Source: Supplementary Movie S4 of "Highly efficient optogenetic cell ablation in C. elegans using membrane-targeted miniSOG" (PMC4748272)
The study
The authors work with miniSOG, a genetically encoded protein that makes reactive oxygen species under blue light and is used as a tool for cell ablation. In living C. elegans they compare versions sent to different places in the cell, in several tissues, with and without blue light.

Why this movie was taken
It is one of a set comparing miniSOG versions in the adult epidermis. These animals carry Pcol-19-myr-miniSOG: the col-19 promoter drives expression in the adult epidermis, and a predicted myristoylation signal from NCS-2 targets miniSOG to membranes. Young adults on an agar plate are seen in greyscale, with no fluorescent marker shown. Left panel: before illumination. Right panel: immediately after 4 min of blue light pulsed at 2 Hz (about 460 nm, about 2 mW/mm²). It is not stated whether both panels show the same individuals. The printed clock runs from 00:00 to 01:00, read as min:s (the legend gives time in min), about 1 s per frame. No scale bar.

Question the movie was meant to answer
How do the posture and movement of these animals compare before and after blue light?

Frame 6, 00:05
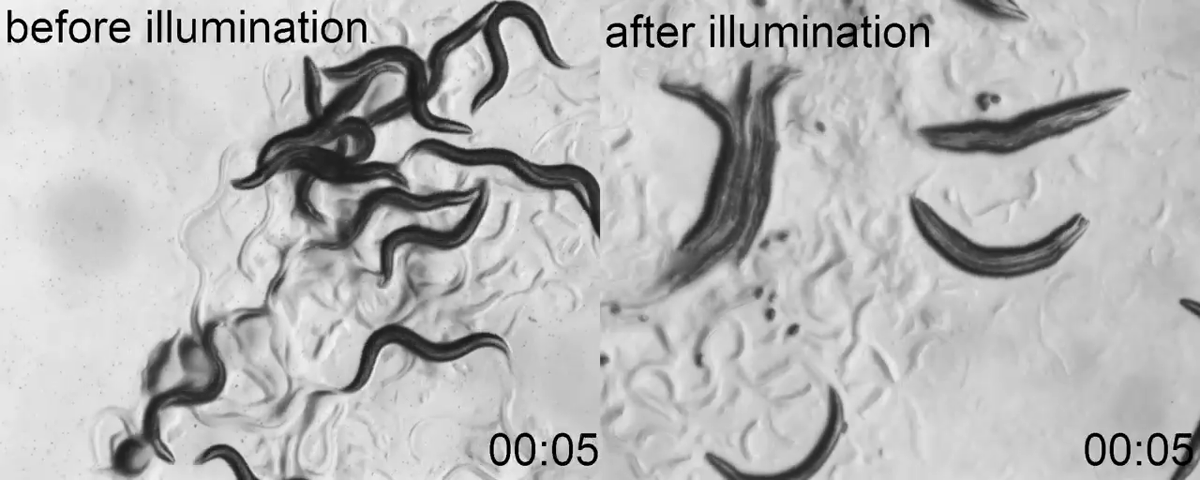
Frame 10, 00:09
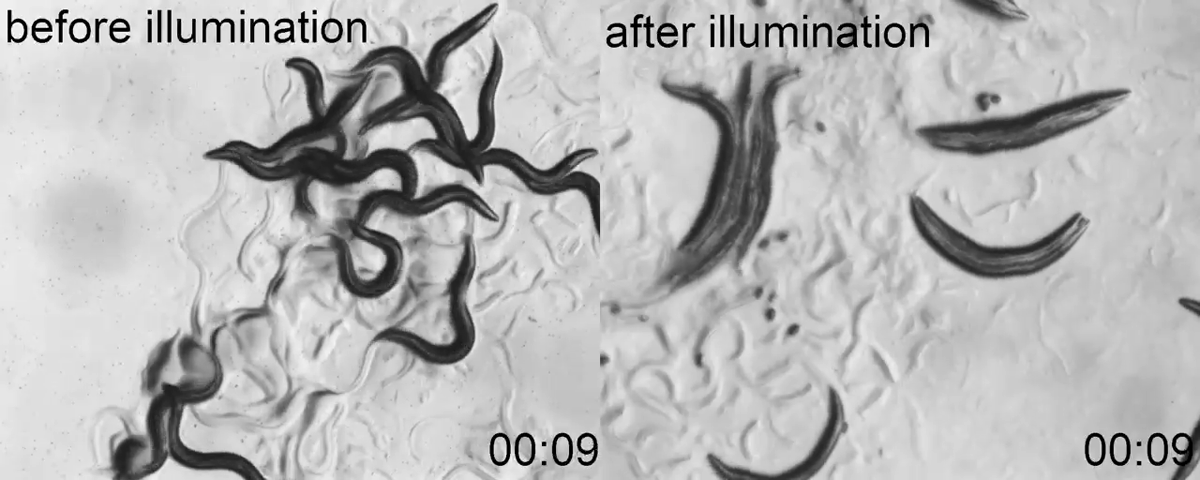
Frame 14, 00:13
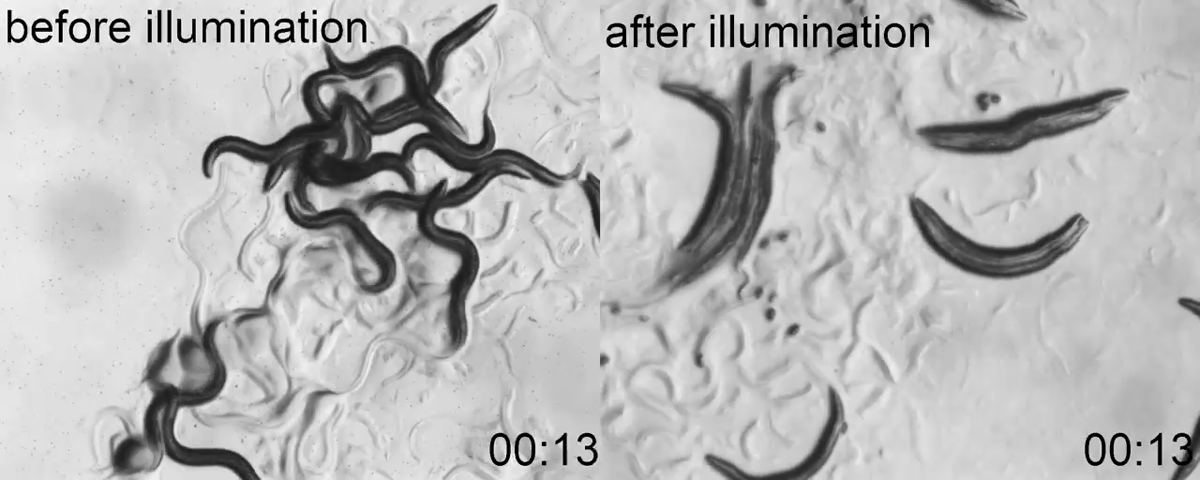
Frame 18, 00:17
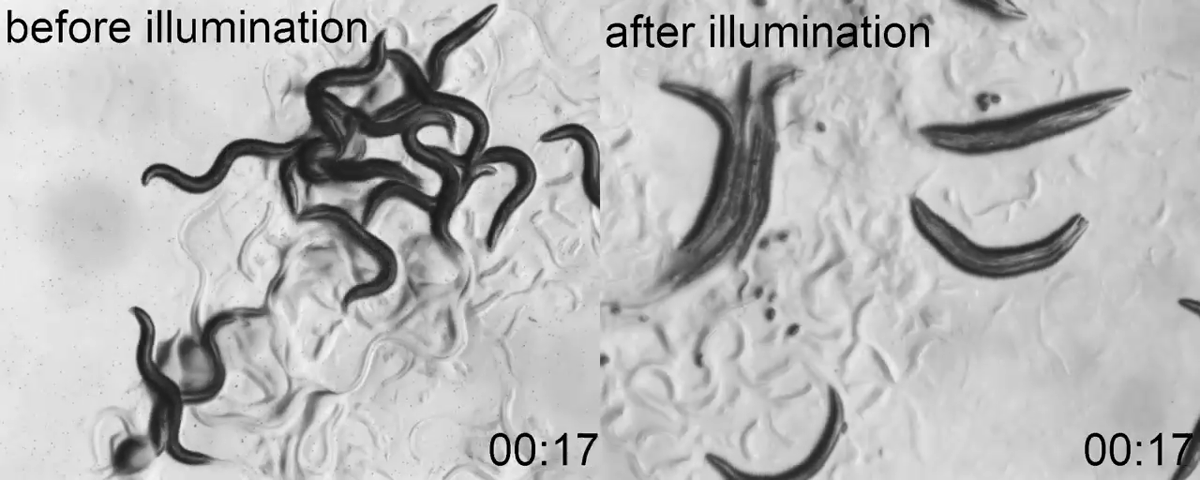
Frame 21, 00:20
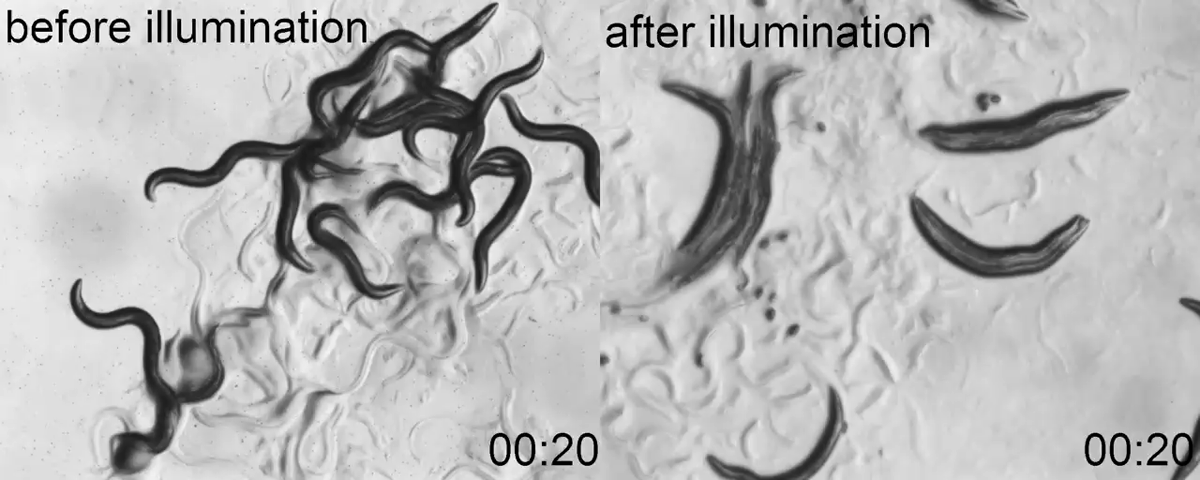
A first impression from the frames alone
Adults that cannot crawl still make weak bends that appear, fade and return. Frames: no illuminated adult travels, yet small local bends recur in every clearly visible group. The straight pair kinks at frames 14-17, by about 2% of body length as estimated in the notes, and is smoother by frame 18. The arced pair becomes angular at frames 17, 28 and 31-33 and returns to a smooth arc between. Knowledge: C. elegans needs body-wall muscle, its attachment through epidermis to cuticle, and internal pressure to turn contraction into thrust. Inference: some muscle probably remains excitable, so epidermal damage may disconnect or weaken the locomotor system without killing the animals. Passive buckling during slow pressure or water-film changes remains possible, though rise and fall within a few seconds makes steady collapse less likely.

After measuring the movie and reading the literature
Worms with damaged skin still twitch, cannot crawl
After light damages their skin layer, these worms stop crawling, but their bodies keep making small bends that last a second or two, which the paper itself reports as muscle twitching.

What this movie cannot show comes first: it has no dead-worm control, no muscle calcium and no measure of force passing through the epidermis, so the cause of the bends is inferred.

Crawling worms need muscle, nerve drive and a mechanical link through the epidermis to the cuticle. The first reader saw that worms whose epidermis was damaged by light no longer travel, yet keep making small, passing bends.

The bends are real. None of the 4 lit groups travels; net shift is 0.1-0.6 px in a minute. All 4 still change shape: edges of the straight pair, arced pair and bundle move with a typical SD of 0.56-0.73 px and the bottom adult 0.23 px, against 0.08-0.11 px for eggs. The straight pair is the clear case. Its largest kink, at frames 14-17, is 2-3% of its length and has gone at frame 18; I counted 15 excursions, usually lasting 2 s. The arced pair is weaker than described, with four one-frame events. I did not count events in the other two groups. Paired worms touch, so one may bend its neighbour.

The pattern repeats. All 5 groups in the two other epidermal movies move above egg noise, including isolated worms. In worms whose muscle was ablated, the midsection region moves no more than the tracks beside it, but the upper group there moves 0.35 px and some tips move. That control leans toward living muscle without proving it. Why the worms are paralysed, by lost force transfer, nerve-circuit fault or partial dose, is untested.

None of this is new. The paper says that paralysed epidermal animals show local muscle twitches and that muscle-ablated animals do not. Its Discussion offers the same model, that muscle contracts but cannot transduce force through the epidermis, and its scoring counts such worms as paralysed. Figures 1, 4, 6 and S1 do not measure the twitches.

One idea goes beyond the text, which calls the contractions uncoordinated. Bends travel in a consistent direction in 3 of 8 groups tested, but in 0 of 3 in this movie. Two of those three groups move bodily by 23 and 56 px, and the third by 4 px. Weak crawling in partly affected worms is therefore the simpler reading.

Verdict: the observation is confirmed, most clearly in one pair; the interpretation is plausible and partly supported; both are already stated in the source paper.

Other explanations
1. Passive buckling, pressure loss or water-film drag, about 8%. For: paired worms share a film and one can bend its neighbour; the S7 control is imperfect. Against: reversal in seconds, constant area, and single worms do it (S3 left single 20 events, S2 low single 28 events).
2. Imaging artefact, under 1%. Egg and track noise is lower than worm movement in every S4 group, about 5-9 times lower than eggs for three and 2-3 times for the bottom adult; registration is stable.
3. Incomplete dose, about 40% as a contributor. Fig. 1c puts about 40% of myr animals non-paralysed after 4 min. In S2 and S3 two groups still travel, 56 px and 23 px. Against in S4: 0 of 4 groups travel.
4. Motor circuit still patterned but weak, about 30% as a contributor. Directional bends in 3 of 8 groups tested: S2 low single p 0.0007, S3 pair p <0.001, S2 diagonal p <0.001, or 0.007 after removing slow drift. Against: 0 of 3 S4 groups (p 0.07, 0.19, 0.17) and 2 of 3 S3 groups are not significant (p 0.11, 0.27), and the significant groups are the ones that move most.

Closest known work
PMC4748272 (opened, the source) is the nearest: same observation, same interpretation, same muscle-ablated contrast. Left over: only the numbers for bend size and duration.
PMC4351089 (opened in part): IFA-2 variants; epidermal separation with collapsed or detached muscle, which fits the epidermis as the force link. Genetic rather than acute; the passage returned does not describe twitching.
PMC5036823 (not opened, abstract opening only): electroshock causes paralysis with muscle twitching; different cause.
PMC5780044 (not opened, abstract opening only): motor neurons as oscillators for backward crawling; relevant only to the travelling-bend idea.

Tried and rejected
A whole-spectrum direction index on S4 outlines was null. A first curvature-skew test gave p 0.000 for most groups, but its surrogates fixed the amplitude spectrum, which almost fixes the statistic; I rejected those p values and rebuilt the null. The rebuilt test detects S2 and S3 cases, so it can find a wave, but at 1 frame/s the S4 null is weak evidence of absence. A check on bodily travel then tied the directional groups to residual movement and lowered the novel case. Camera shift, brightness change and outline-area change were checked and rejected as causes. Six searches found no other report of acute adult epidermal ablation with residual twitching.

